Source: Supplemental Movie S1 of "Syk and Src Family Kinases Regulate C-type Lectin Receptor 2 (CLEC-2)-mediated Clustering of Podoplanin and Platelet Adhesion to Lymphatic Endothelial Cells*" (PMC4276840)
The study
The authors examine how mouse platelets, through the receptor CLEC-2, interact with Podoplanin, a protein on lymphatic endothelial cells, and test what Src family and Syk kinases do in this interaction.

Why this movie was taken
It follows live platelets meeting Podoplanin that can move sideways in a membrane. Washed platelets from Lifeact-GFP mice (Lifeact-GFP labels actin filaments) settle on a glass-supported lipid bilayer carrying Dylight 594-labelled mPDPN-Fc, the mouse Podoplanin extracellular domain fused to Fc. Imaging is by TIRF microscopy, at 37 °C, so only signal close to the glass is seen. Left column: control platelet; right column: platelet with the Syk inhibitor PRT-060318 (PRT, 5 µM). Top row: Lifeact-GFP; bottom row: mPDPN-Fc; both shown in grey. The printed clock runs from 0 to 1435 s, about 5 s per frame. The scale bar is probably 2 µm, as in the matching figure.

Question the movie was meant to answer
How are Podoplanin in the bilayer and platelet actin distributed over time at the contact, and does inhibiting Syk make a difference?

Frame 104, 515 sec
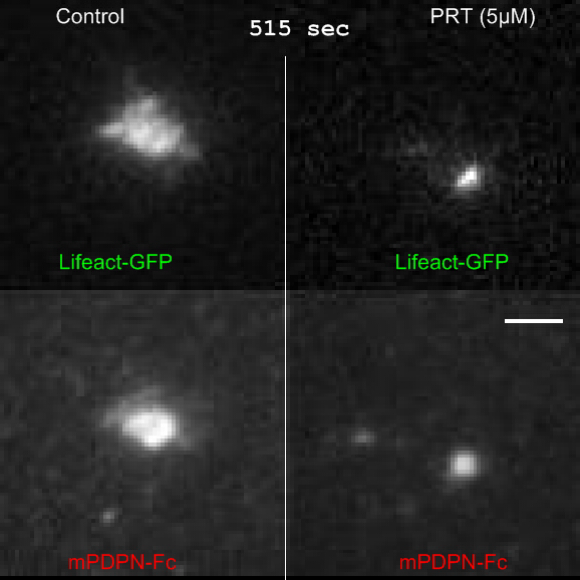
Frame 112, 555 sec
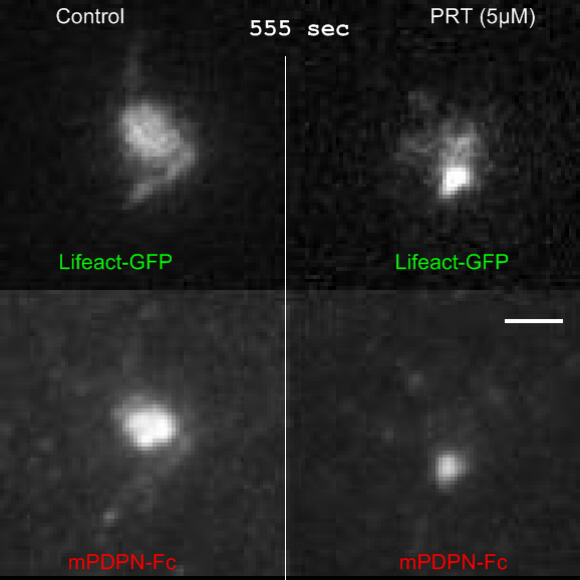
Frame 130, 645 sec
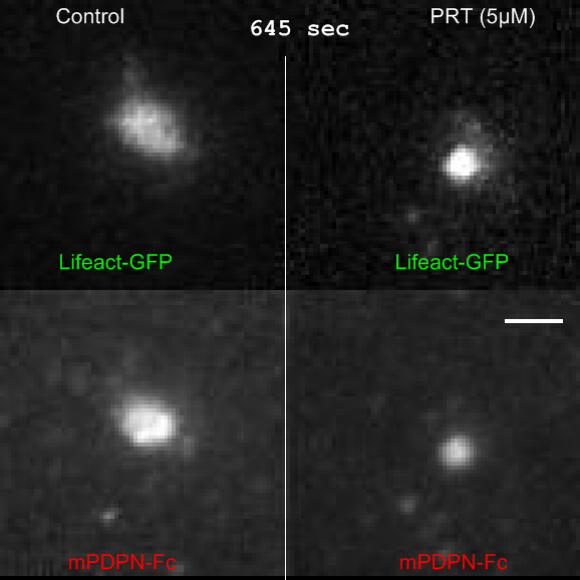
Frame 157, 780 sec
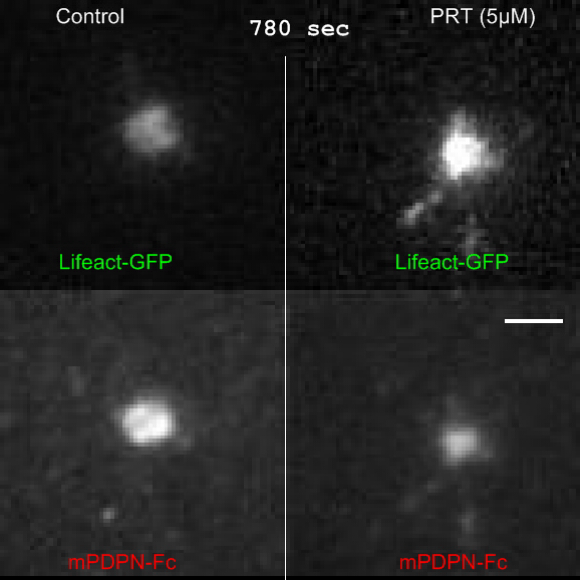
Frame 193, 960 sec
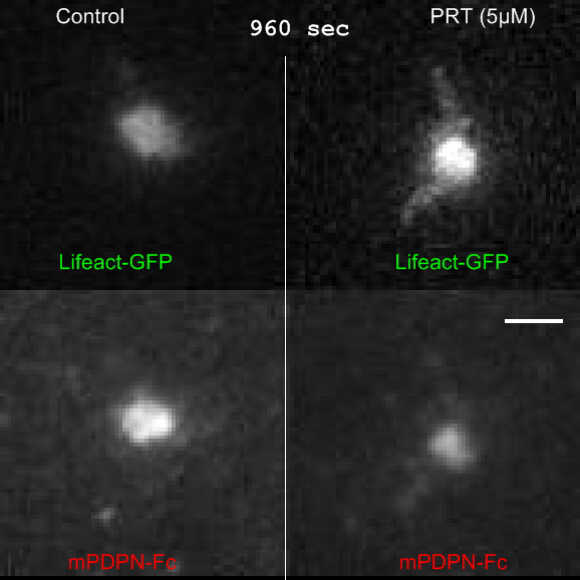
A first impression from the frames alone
The two ligand cores evolve in opposite directions: the control compacts, the inhibited one spreads. In the control, scattered Podoplanin clusters crowd into a dense core by about 445-515 s, and their total stops rising near 400 s. The inhibited platelet starts from a compact round spot at 515 s. By 1435 s this has become a broader, lobed, dimmer-looking patch: total signal about doubles while area at half-peak grows about fourfold, so density does not rise. Both end near 2 µm². Inference: Syk activity may supply the inward force or crosslinking that packs bound ligand, while capture goes on without it. Another possibility is that the ligand area simply follows the slowly growing actin contact. One platelet per condition leaves chance open.

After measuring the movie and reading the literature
Drug-treated platelet's ligand patch grows but thins
In the one Syk-inhibited platelet filmed, the spot of captured Podoplanin grew about fourfold in area while its brightness per area fell by about a fifth; the thinning did not recur in the one Syk-mutant platelet, and the paper already reports that without Syk activity the central cluster ends up enlarged and loosely packed.

The thinning rests on one platelet. It appears in 1 of 1 PRT-treated platelet in the movies, 0 of 1 Syk R41A platelet, and not in the PRT platelet printed in Fig. 5A, which condenses from strands. Tests that would establish cause (many cells, FRAP, drug wash-out) cannot be run on these files.

Within that platelet the observation holds. The Podoplanin core grows from 0.50 to 1.96 µm² between about 515 s and the end while local ligand signal doubles, 207 to 401. Core density falls from 134 to 107 grey levels, and nine of nine combinations of smoothing and threshold agree in direction, with falls of 11-23%. No ligand pixel clips. Optical blur would hide rather than create the fall. Background and a fixed spot do not bleach, though bleaching of ligand held for long in the core is not excluded.

About two thirds of the fall comes before about 780 s. After that, area more than doubles with only about 8% further thinning. The core and its margin gain about 180 units while signal around them does not decline (91, 122, 106), so the enlargement reflects net capture rather than spreading of a fixed pool. Where new ligand enters, and whether the widening actin contact sets the area, are inferences; actin and ligand grow together without a resolved lag.

The contrast with the control is weaker than stated. Control microclusters gather, but by about 400 s. Thereafter half-peak area is flat and only the faint surround retracts; early density is a lower bound because up to 9% of core pixels clip. 'Opposite directions' thus compares different phases of two cells. Other control cores, in S2 and S3, also enlarge. The R41A core grows from 0.96 to 2.31 µm² at flat density and later at apparently rising density, with clipping.

The biological meaning is already in the paper. With PRT, contacts are filled with ligand after 45 min (Fig. 4), FRET between Podoplanin molecules is lost (Fig. 7), and the authors write that a central, 'albeit enlarged', cluster is not enough for molecular packing. Later papers attribute CLEC-2 clustering to Syk crosslinking.

What is left is a time course: one small core thinning early, then growing by capture. I judge continued capture at a looser density most likely (about 60%), cell-to-cell variation next, and true Syk-dependent loosening unlikely (about 15%). Unclipped raw data from many platelets, plotted as area and density against time since contact, would decide.

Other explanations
(1) Real early loosening of a transiently tight core because Syk crosslinking is missing (about 15%). For: early density fall in all nine segmentations, larger after blur correction. Against: 1 platelet; R41A does not show it; the core gains signal instead of only spreading it. Missing tests that cannot be run on these files: many PRT platelets, FRAP, drug wash-out.
(2) Cell-to-cell variation: a platelet that began with a small, moving contact and then settled (about 20%). For: one cell per condition; control and R41A cores also enlarge; the Fig. 5A PRT platelet condenses from strands. Against: the Fig. 4 difference between PRT and vehicle at 45 min is an average of three experiments.
(3) Imaging or display effect (about 5%). Against: no clipping in the PRT ligand panel, blur acts the other way, background steady (32.8 to 33.0), fixed spot brightens. Not excluded: bleaching of long-held ligand (both checks allow exchange or accrual; the control total falls ~15%), dye self-quenching, unknown contrast scaling.

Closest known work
Nearest: PMC4276840 (source, opened): same system, enlarged ligand-filled FRET-negative cluster without Syk activity; left as new is only the time course of area and density in one cell. PMC10082178 (opened, passages): PRT-060318 reduces nanobody-induced CLEC-2 clustering by FCS, attributed to Syk binding two phosphorylated tails; soluble ligands, HEK cells. PMC9731471 (opened, passages): PRT blocks rhodocytin- and AYP1-induced CLEC-2 clustering; proposes Syk brings in more CLEC-2 and clusters podoplanin further; no contact time course. PMC10715734 (opened, passages): on planar bilayers B-cell contraction raises receptor density in clusters and blocking Arp2/3 or N-WASP reduces the rise; same density-over-time idea, other receptor, no Syk block in passages read. PMC4990172 (opened, passages): Syk/Src inhibition destabilises platelet binding to podoplanin under flow. PMC9047714 and PMC4789268: abstract openings only.

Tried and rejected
Clipping as cause of PRT dimming: rejected. Blur making a small core look dense: rejected, it does the reverse. Choice of threshold or smoothing: rejected, 9 of 9 segmentations agree in sign. Redistribution from the surround into the core: signal outside does not fall; my earlier statement that little signal lies outside was wrong, since about 91-122 diffuse units do. Control compaction during frames 104-287: not found with a measure that does detect PRT, S2 and S3 core growth. Actin leading ligand: no lag resolved. R41A as a repeat: growth at flat, then apparently rising, density. Bleaching: not seen in background or fixed spot, but not excluded for bound ligand.

